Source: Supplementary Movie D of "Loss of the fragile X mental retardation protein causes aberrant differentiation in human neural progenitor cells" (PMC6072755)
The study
The authors knock out FMR1, the gene encoding FMRP, in a human male iPSC line (TIG114), derive neural progenitors from wild-type and knockout cells, let them aggregate and differentiate for about two weeks into neural spheroids containing MAP2-positive neurons, and compare them. Some knockout spheroids are differentiated in the presence of the protein kinase inhibitor LX7101 (10 µM).

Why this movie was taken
It is one of four movies (A to D) of calcium imaging in these spheroids, without a described stimulus. Green is taken to be the calcium signal, brighter when intracellular calcium rises; the text available does not name the indicator. Single panel, one field. The text does not say which genotype or treatment movie D shows (wild type, knockout, or knockout with LX7101 are possible). Frame interval, duration and scale are not given, and no clock or scale bar is visible.

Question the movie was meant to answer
Does the calcium signal of individual cells in the spheroid change over time, and if so in which cells and how often?

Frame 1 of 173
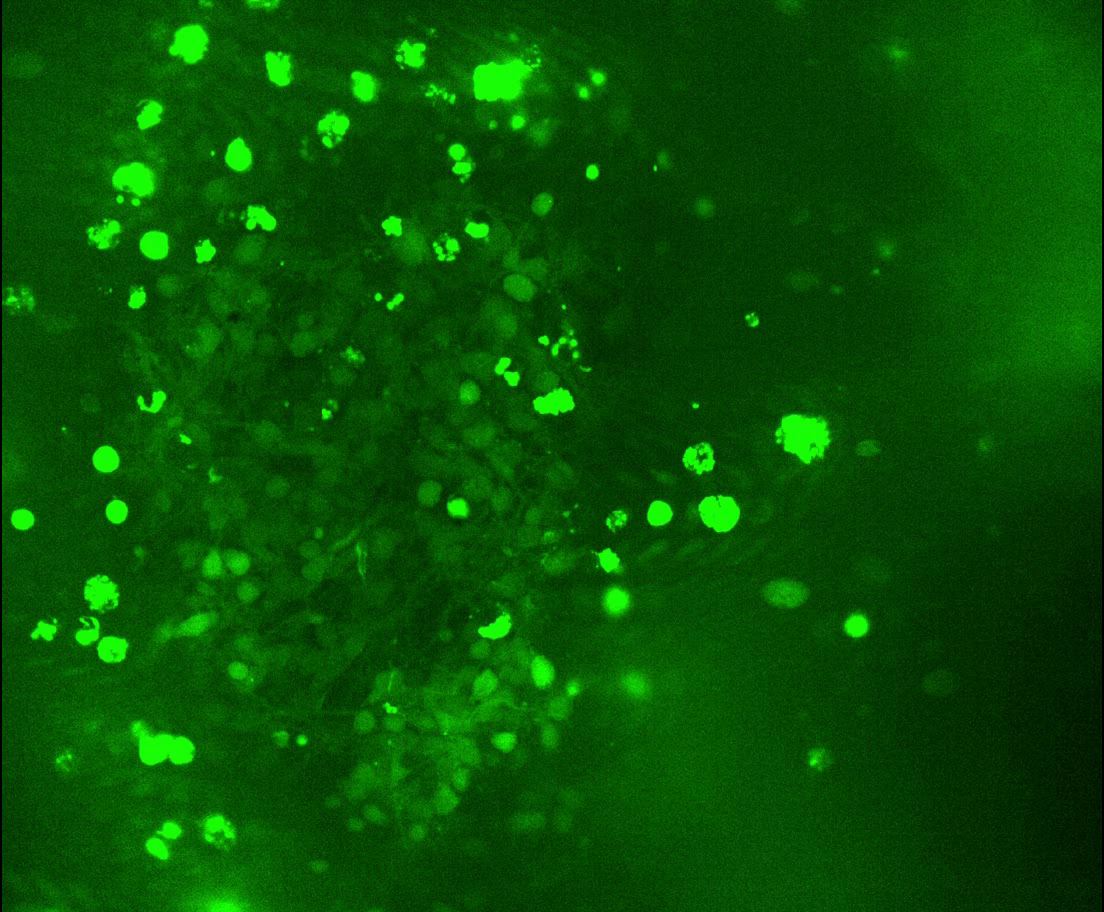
The spheroid is a mixed tissue of human neural progenitors and young neurons about two weeks into differentiation, and the movie asks whether its cells raise their calcium spontaneously. Such cells normally hold cytosolic calcium near 100 nM, using pumps and exchangers. In neurons, a spike opens voltage-gated channels, giving a fast rise and slower decay; progenitors more often show slow waves from internal stores. FMRP represses translation of many synaptic and channel mRNAs, so its loss could alter this activity, but the genotype and treatment here are not stated.

In this single frame, most cells of the spheroid are dim, smooth ovals with some fine processes between them, consistent with intact cells at low resting calcium. A compact group at one edge of the cell mass is somewhat brighter, through higher calcium, more indicator or better focus; one frame cannot separate these. The most intense bodies are saturated spheres and clusters of fragments scattered over and around the tissue. They are probably dying cells and apoptotic remnants that have lost calcium control or trapped indicator, so their brightness should not be read as firing. The dim, intact cells are the ones to watch, and they set the baseline for any transient.

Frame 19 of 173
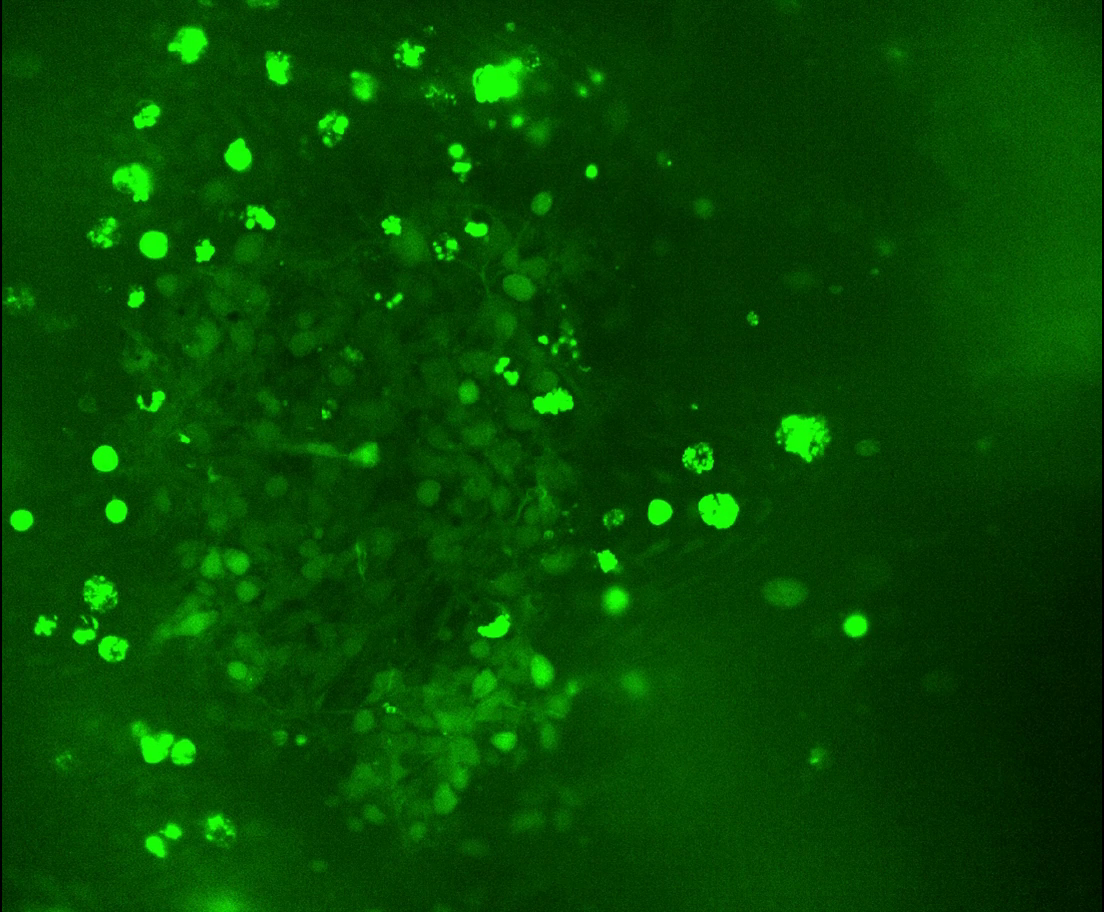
Individual cells in the spheroid are raising their calcium spontaneously and mostly out of step with one another, as expected of young neurons that are excitable but not yet firing as one network. The clearest is a cell with a long tapering process: at rest in frame 1, bright by frame 4, back to near baseline by frames 10 to 13, and bright again at 16 to 19. Its soma starts to brighten a frame or two before the far part of the process, so the event probably begins at the soma and opens voltage-gated calcium channels along the cell, though release from stores is not excluded.

A star-shaped cell fires at 6 and 16. Its process reaches a small round cell, which fires at 7 and weakly at 14, so contact between them may matter. Another round cell peaks at 11, and a branched arbor at 16 is fading by 19. In the brighter edge group most cells are steady, but one shows small rises of about 13% at 6 and 14, so the group is live tissue with a high standing signal. The fragmented bodies show no such transients, supporting a dying-cell reading, but one intense cell in frame 1 dimmed by frame 7, so it was probably a live cell caught mid-transient.

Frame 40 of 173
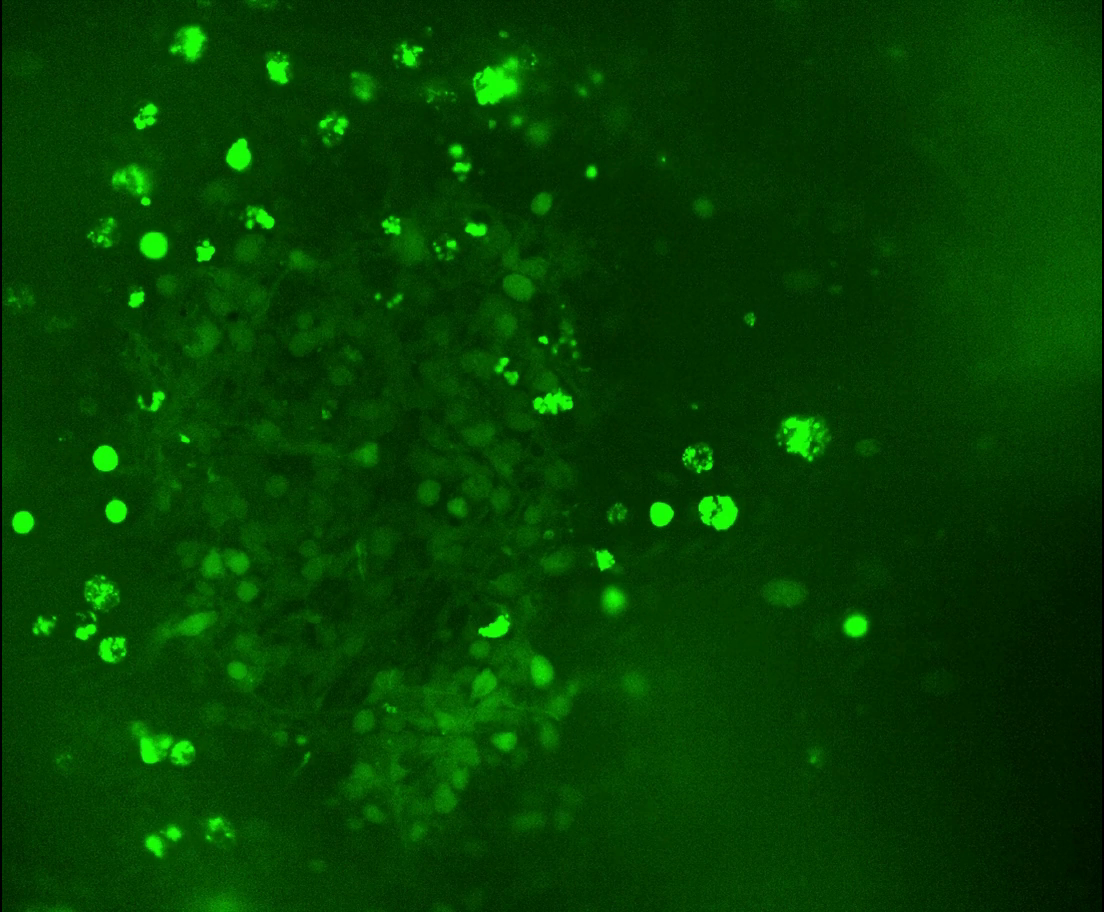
The cell with the tapering process is now a repeat firer. It returns to baseline by frames 23 to 26, peaks at 27, is at rest by 33, peaks again at 37 and is fading by 40. With its earlier peaks the gaps are 13, 10 and 10 frames, already close to a rhythm. Such repetition suggests bursts of spikes, each loading calcium that pumps then clear. The drive could be intrinsic pacemaking or synaptic input, including GABA, which often depolarises immature neurons; this movie cannot separate them.

Other cells repeat too. The star-shaped branched cell fires at 26 and 34, and the small round cell it touches at 24 and 27. The round cell that was bright in frame 1 fires at 23, 29 and 36 with clear dips between, so it is bursting every six to seven frames. A wedge-shaped cell fires at 21 and 31, a cell with a curved process at 33, and a triangular cell at 36 to 37 that is fading by 40. Another round cell, active until about 24, falls silent from 30. No wave spreads from these cells. The edge group stays mostly steady, with one small rise at 34.

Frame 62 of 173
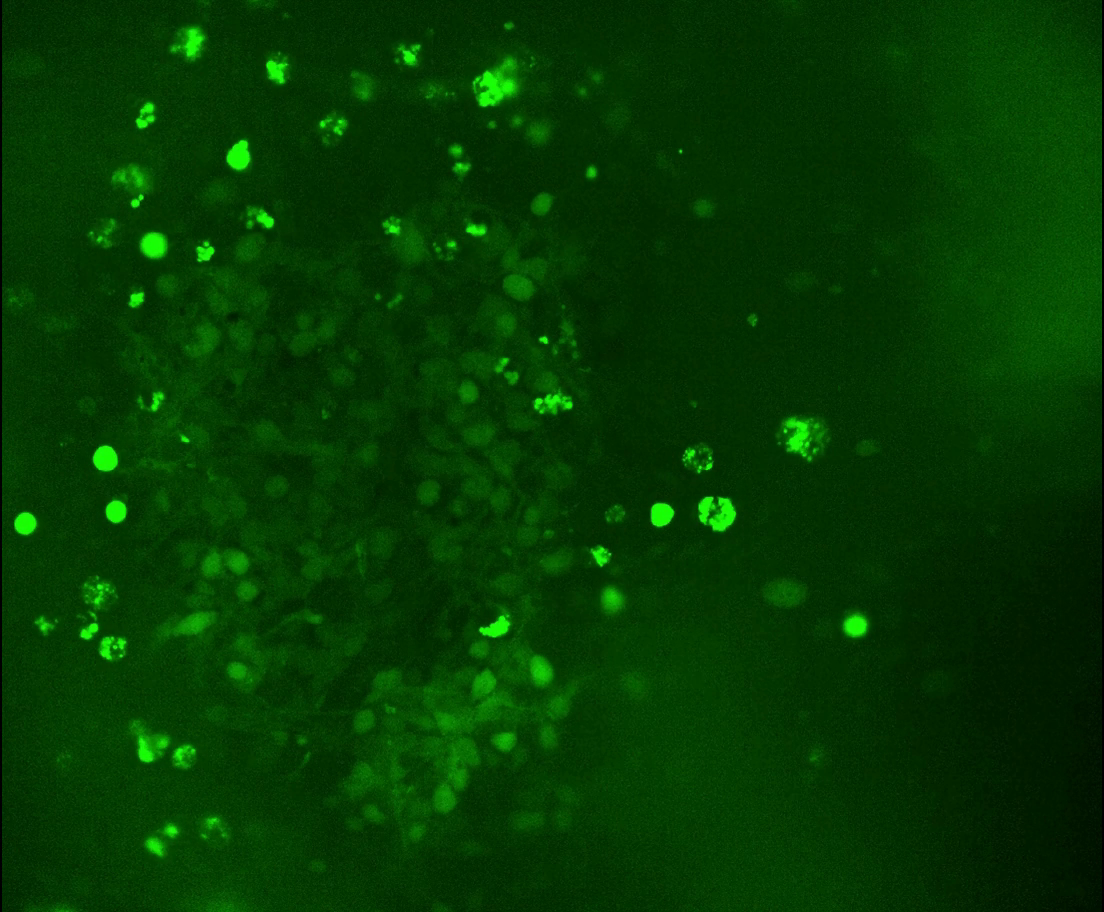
The tapering-process cell keeps firing with a regular rhythm. It reaches rest by frame 44, peaks in soma and process at 46 to 47, is back near baseline at 51 and 55, peaks again at 56 to 58 and has cleared by 62. Spacings of 9 to 10 frames, matching the two before, favour an intrinsic pacemaker, probably spike bursts separated by calcium clearance, but rhythmic synaptic input could do the same.

Other cells repeat too. The star-shaped cell fires at 43, 49 and 54, and the small round cell touched by its process fires at 44 and 54, again within a frame. The bursting round cell fires at 41 and 53. Another round cell, silent since about 30, starts a new bout at 53 and fires again at 60, so it is still raised at 62. A beaded neurite lights at 49. At 53 to 54 four cells are active, and the tapering cell and the wedge-shaped cell follow together at 56, which could reflect local coupling or chance. Most neighbours stay dim, so there is no network-wide burst. The edge group is mostly steady, but one of its cells rises by about a fifth at 61.

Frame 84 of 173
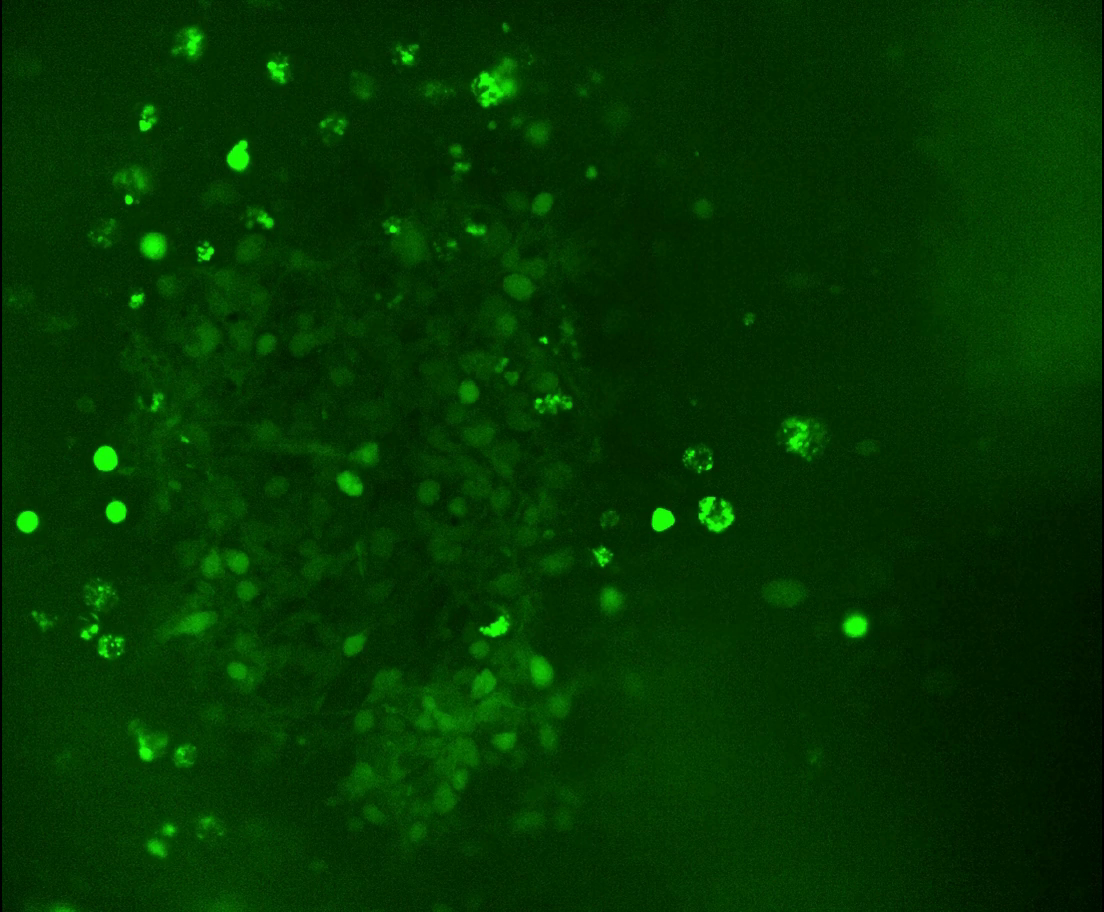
The tapering-process cell holds its rhythm, which keeps the pacemaker reading alive: it peaks at frames 66, 76 and 83, with rest between, so the gaps are 10, 10 and 7 frames. The wedge-shaped cell deeper in the tissue now fires with it, at 66, 76 and 83, as both did at 56. Shared input or coupling could lock them, but two cells of similar rhythm could also run in phase by chance. A round cell keeps its own schedule, up at 66, 71 and 80 with dips between.

Other cells also fire. The cell with the curved process lights its process at 66, before its soma at 67 to 69. The event therefore probably starts in the neurite, or shows there first because calcium rises faster in a thin process; the tapering cell has the opposite order. A branched arbor appears at 79 to 80 and is gone by 84, while a teardrop-shaped cell peaks at 80 and is fading by 84. An oval cell rises at 80 and is at its highest at 83 to 84. Most neighbours stay dim. In the edge group, the cell that rose at 61 has recovered by 77, a slow decay, and a small process-bearing cell jumps by about 40% at 83.

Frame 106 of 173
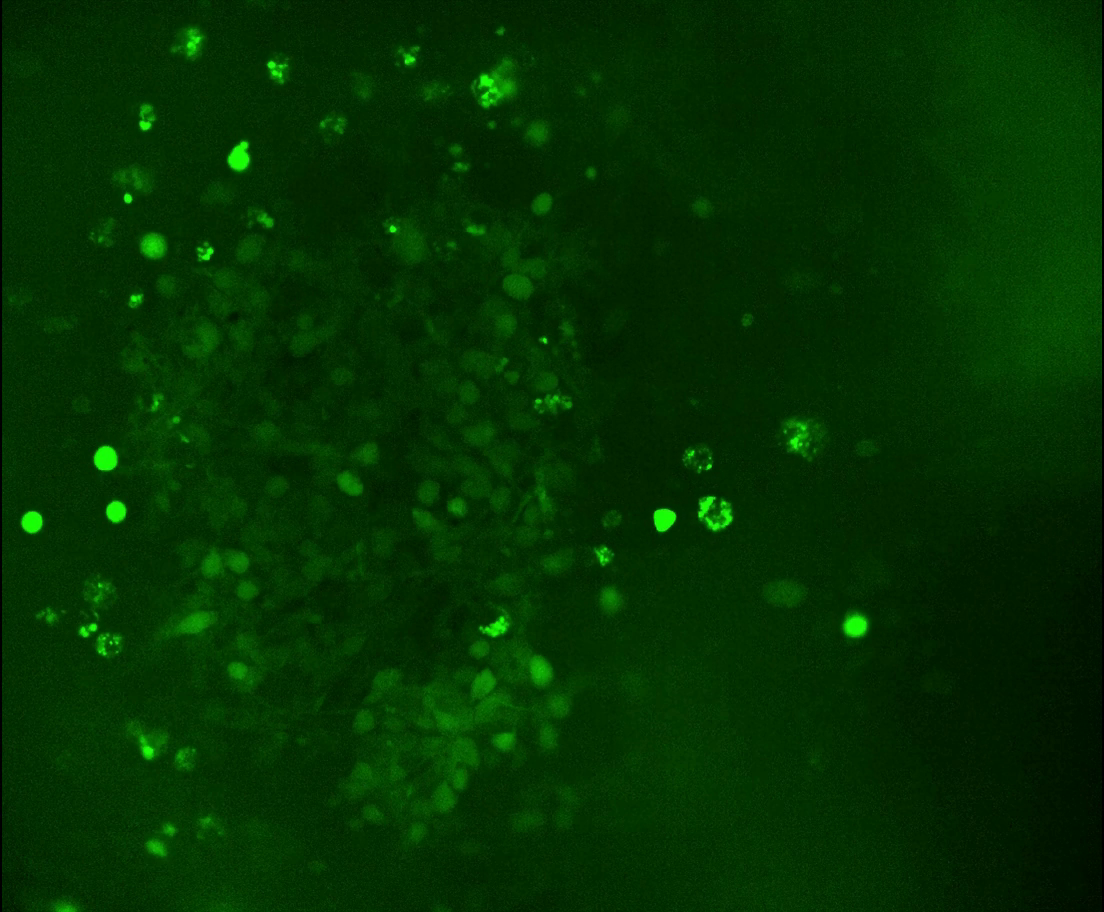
Spontaneous calcium activity continues, and two cells are firing in step. The tapering-process cell peaks at frames 91 and 99 to 100 and is rising again at 106; the wedge-shaped cell peaks at 91, 99 and 106. Since frame 56 they have fired together every 7 to 10 frames, and the gap shortened in both. That favours a shared drive, though it is not proof of a connection. The round cell beside the wedge runs separately, at 87, 93 and 100 with dips and shrinking peaks, so closeness alone does not set the timing.

The star-shaped cell (87, 91) and the small round cell it touches (86, 93) again fire close together. The cell with the curved process lights at 99, neurite before soma, and clears by 106. Its events at 33, 67 and 99 to 100 are about 34 frames apart, a slower rhythm of its own. A spindle-shaped cell fires around 94 to 100, and the branched arbor fires at 103 and is fading by 106. The oval cell raised since 80 declines only slowly, suggesting slower clearance or sustained entry or release. The edge group shows only small rises, at 89 and 99 to 100. No wave or network burst appears.

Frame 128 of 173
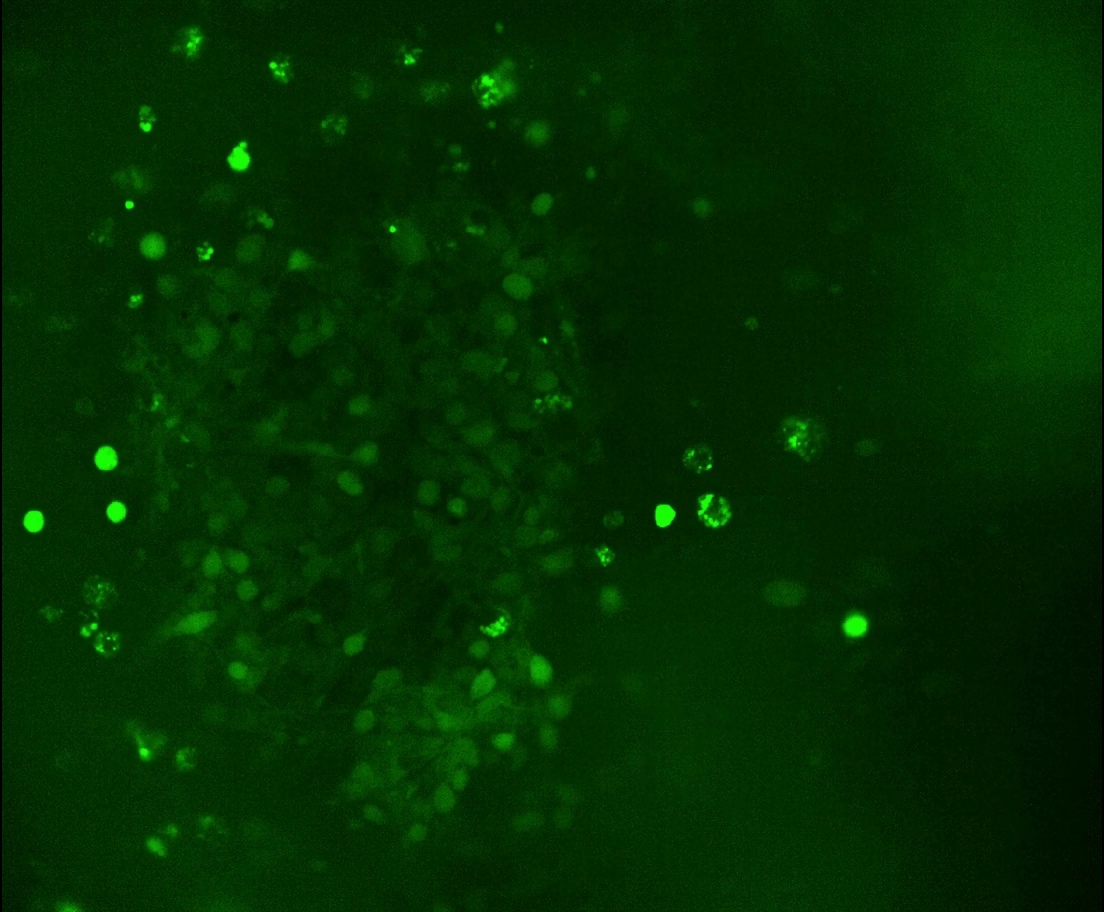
Spontaneous calcium activity continues cell by cell, and the two cells that fired in step now separate. The wedge-shaped cell quickens, peaking at frames 113, 119 and 126, while the tapering-process cell peaks at 107, 116 and 126, at rest between. Each keeps going at its own pace, so each probably has its own rhythm generator or input, and their earlier locking was at most loose.

Other cells fire briefly: the small round cell peaks at 110 and is back at baseline by 113, a curved neurite shows only at 113, a beaded neurite lights at 119, and another round cell jumps at 123 to 124 and is fading by 128, when a triangular cell is lit elsewhere. The round cell that had been bursting since 53 falls silent at about 113, so its activity comes in bouts. The teardrop-shaped cell near the edge group, which fired at 80, jumps again at 114 and stays raised to 128 with small further rises, suggesting repeated entry on top of slow clearance. The slowly recovering oval cell has lost about half its rise by 120. In the edge group only small rises appear, at 109 and 121. The scattered order shows no wave or network burst, and most cells stay quiet.

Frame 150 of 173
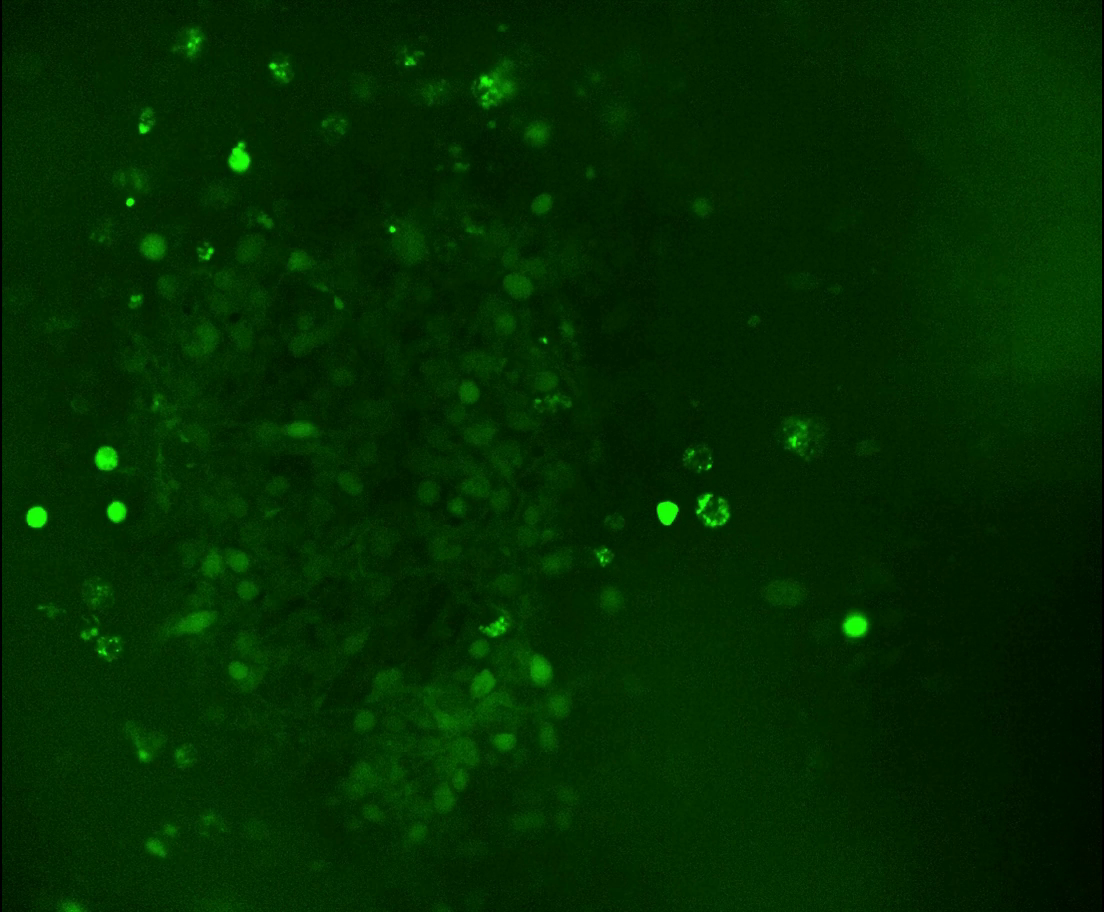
Live cells in the spheroid keep firing separately, and their recoveries differ in speed, so calcium entry, release or clearance probably varies between cells. The tapering-process cell, raised at frame 128, rests at 131 to 133, peaks at 136, rests at 140 to 141, peaks again at 143 to 144 and is low by 150. These are two events on its usual 7 to 10 frame spacing, smaller than before, so the rhythm persists while each burst loads less calcium. The wedge-shaped cell fires at 131, 139 and 146.

The cell with the curved process lights up at 134 and has nearly cleared by 139, again 34 frames after its last event. An oval cell jumps at 137 and has lost half its rise by 141. A round cell that had been silent since about 113 jumps at 131 and stays raised to 150 with further peaks, suggesting repeated entry on top of slow clearance. A round cell that peaked at 11 fires a second time at 130. The teardrop-shaped cell near the edge group dips by 137, fires at 140 and is low by 149.

At 150 a spindle-shaped cell and a thin beaded neurite light up. The triangular cell near that neurite, which also fired at 137, rises again, but their connection is unclear. Most neighbours and the edge group change little, without a wave or network burst.

